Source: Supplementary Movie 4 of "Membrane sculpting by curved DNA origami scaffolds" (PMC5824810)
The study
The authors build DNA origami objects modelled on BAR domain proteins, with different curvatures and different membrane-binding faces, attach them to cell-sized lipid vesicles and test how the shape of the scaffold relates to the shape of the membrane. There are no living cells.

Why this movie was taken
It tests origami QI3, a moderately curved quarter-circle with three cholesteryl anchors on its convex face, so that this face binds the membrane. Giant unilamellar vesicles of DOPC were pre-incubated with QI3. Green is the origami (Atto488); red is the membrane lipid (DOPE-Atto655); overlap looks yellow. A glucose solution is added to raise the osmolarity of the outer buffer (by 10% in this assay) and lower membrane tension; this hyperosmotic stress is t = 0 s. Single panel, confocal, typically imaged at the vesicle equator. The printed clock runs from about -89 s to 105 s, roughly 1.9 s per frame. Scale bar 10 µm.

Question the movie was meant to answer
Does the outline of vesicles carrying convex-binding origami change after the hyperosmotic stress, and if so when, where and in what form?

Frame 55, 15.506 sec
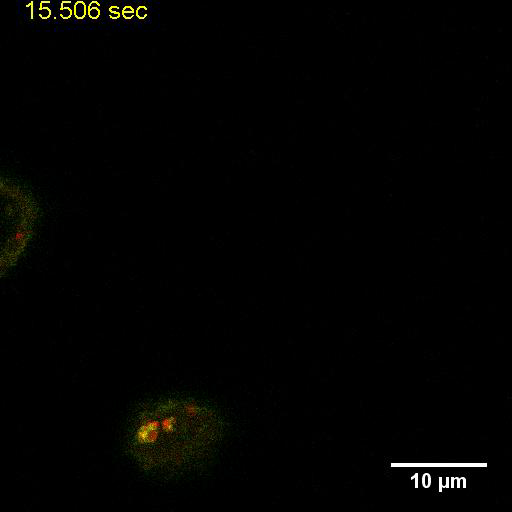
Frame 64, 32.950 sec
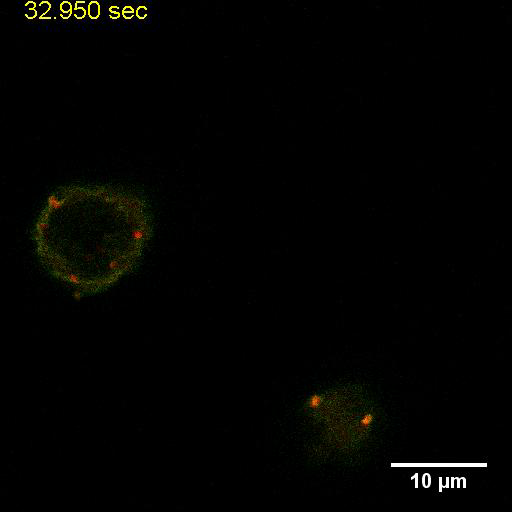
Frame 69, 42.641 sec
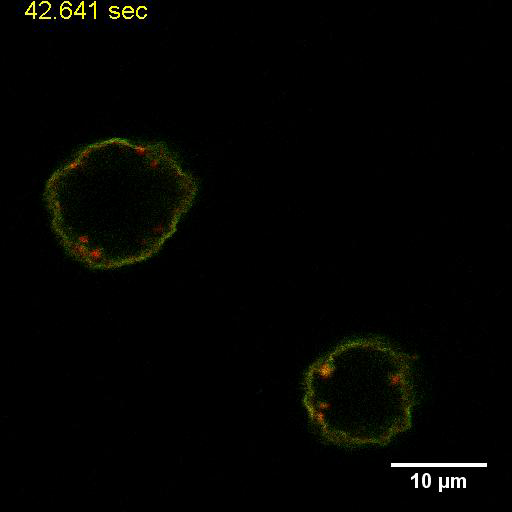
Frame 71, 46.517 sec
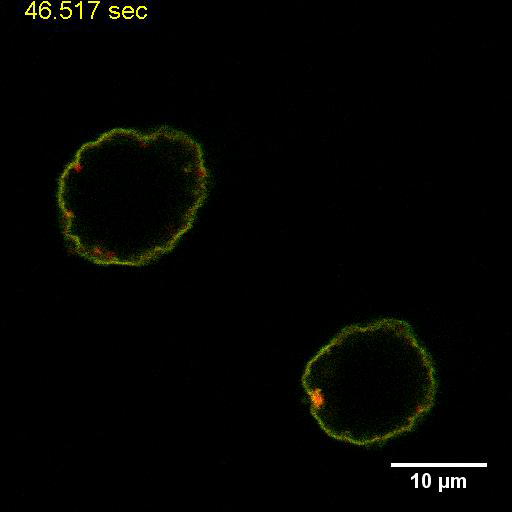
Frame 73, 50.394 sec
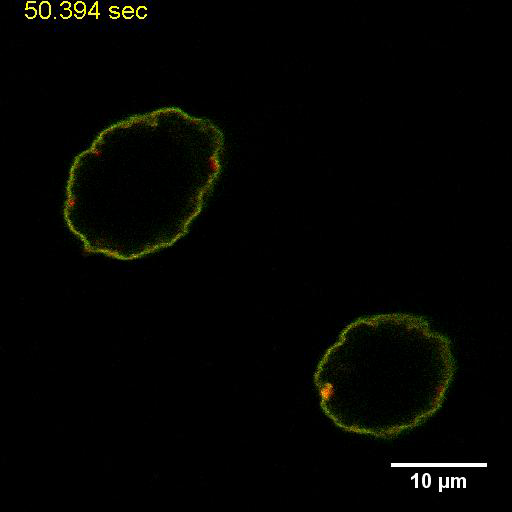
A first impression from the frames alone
The most strongly bent membrane appears depleted in the convex-binding origami. Seen: many bodies at or inside the wall have more lipid than origami signal relative to the adjacent contour. Established expectation: an outer-leaflet scaffold bound by its convex face should favour inward-curved membrane, so inward buds should be enriched, not depleted. The notes report similar lipid-dominated bodies under flat-faced origami. Inference: bud curvature may exceed what a stiff, moderately curved arc can follow, so the coat is excluded and shapes only the micrometre-scale contour; alternatives are Atto488 quenching in crowded or sealed buds, or multilamellar lipid. This would separate two size scales of response: buds made by bare deflation and undulations set by the scaffold.

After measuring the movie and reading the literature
Lipid bodies after osmotic shock lack origami coat
In the two coated vesicles filmed here, osmotic shrinkage brings up small lipid-rich bodies just inside the wall that carry less DNA origami than the wall; one vesicle with flat-binding origami shows the same, so the effect is not special to the convex scaffold, and its cause is untested.

When a vesicle loses water it has more membrane than its volume needs. Where does that membrane go, and does bound origami go along? Two things could not be tested: whether the membrane in these bodies was ever coated, and how bent it is. The one available test of coat loss came out against it.

The first reader saw bodies on the QI3 vesicles richer in lipid than in origami. This is real in 2 of 2 vesicles. Detections rise from about one to six per frame; the median body has 2.56 times the wall's lipid but 1.01 times its origami, about 0.4 µm inside the origami line, further than the colour offset. The reverse search finds almost no origami-excess objects (0.03 per frame against 5.56). Much of the green is the adjoining wall: the extra lipid carries about 30% of the wall's origami per lipid. Depletion is not universal: many bright spots and folds carry a near-normal coat, and before stress one inner vesicle is origami-rich.

The proposed cause, a convex arc excluded by excessive curvature, is not supported. The one flat-binding QR3 vesicle shows more bodies, also depleted. One inner body about 2 µm across in the concave Q3 movie has almost no green, at a size where curvature is too weak to exclude the arc (inference). Lipid bodies appear without bound origami and without any origami, even before stress. Sticky convex origami decorates inward tubules.

The two-scale idea partly survives. Compact bodies do not need the convex coat; by eye, ragged outlines occur in 2 of 2 QI3 vesicles and 0 of 4 in the other movies. The authors already report this outline.

Why the bodies are poor in origami is open. Either a 110 nm bundle is kept out of narrow folds, or the membrane was never exposed to origami. Expulsion should raise origami per lipid on the wall; it fell slightly in all movies measured, though unresolved bodies and folds blur that test. Quenching is unlikely but untested in small bodies. An outer-leaflet dye before the shock would decide.

The paper pictures these bodies in Fig. 3 and Supp. Figs 15, 16 and 21 without analysing their coat in the text read. The nearest opened paper reports coat-free inward storage on deflation. What is left as new is a small addition: origami is scarce in such bodies in three vesicles.

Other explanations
1. Curvature exclusion specific to a convex arc (first reader): 0.1. Against: flat QR3 shows depletion too (1 of 1 vesicle; slope 0.61 against wall 2.92). In Q3 one hollow-looking inner body ~2 µm wide has G only 3-4 grey levels; its curvature (~1 per µm) is far from the scaffold's 11.6 per µm, so steep curvature sorting cannot explain it (inference; it may be an inner vesicle never exposed to origami). QI3-S14, which is laterally sticky, gives origami-decorated inward tubules in ~15% of vesicles (36 of 244; Supp. Fig. 21). Missing test: body curvature, below resolution.
2. Pre-existing inner or multilamellar lipid never exposed to origami: about 0.4 as at least part of the cause (overlaps the main explanation). For: red inner vesicles or wall blobs before stress (Supp. Fig. 16a,e,f,g; Q3 movie); wall G/R does not rise. Against as sole cause: detections rise 6-fold (QI3) and 35-fold (QR3), though reserve lipid flat against the wall could detach. Missing test: outer-leaflet dye before shock.
3. Atto488 quenching in closed or crowded buds: 0.05-0.1. The ~1.8 µm inner vesicle is bright green before stress, but crowding in smaller bodies is untested; needs lifetime imaging.
4. Misregistration, motion between channels or selection bias: <0.05.
5. Lipid-dye aggregates not connected to the vesicle: 0.05; not excluded for the smallest bodies.

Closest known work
Nearest opened: PMC6081385 (passages): deflated electroformed DOPC/DOPG GUVs store surplus area in inward tubes with no coat. Differs: charged lipid is needed, pure DOPC showed no inward preference, no scaffold. Left as new: only that origami bound by its convex or flat face is scarce in such inner bodies (3 vesicles).
PMC5824810 (source, opened): same images; ratio not measured.
PMC8785185 (passages): pure DOPC GUVs form inner daughter vesicles after glucose stress is reversed. Differs: reversal required, no scaffold.
PMC4634128 (passages): IRSp53 I-BAR sorting is non-monotonic in negative curvature. Same principle as the first reader's; differs: enrichment on calibrated tubes.
PMC12511405 (passages): assembling DNA origami shells with outward cholesterol drive coated inward buds; opposite outcome.
PMC4956757 (abstract opening only, not opened): I-BAR-coated inward tubes.
No hit in 7 searches reported bound origami depleted from deflation bodies.

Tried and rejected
Chromatic shift: too small. First peak selection on red or green alone is selection-prone, so a symmetric green-excess test was added. Origami budget as proof of expulsion: QR3 green rose 1.44x, but red on the same arcs rose 1.47x; the ratio was flat and the idea was dropped. Whether the pre-stress inner vesicle has green in lumen or membrane was not resolved. 'Most strongly bent' was not measurable. Contour raggedness was judged by eye, not measured.

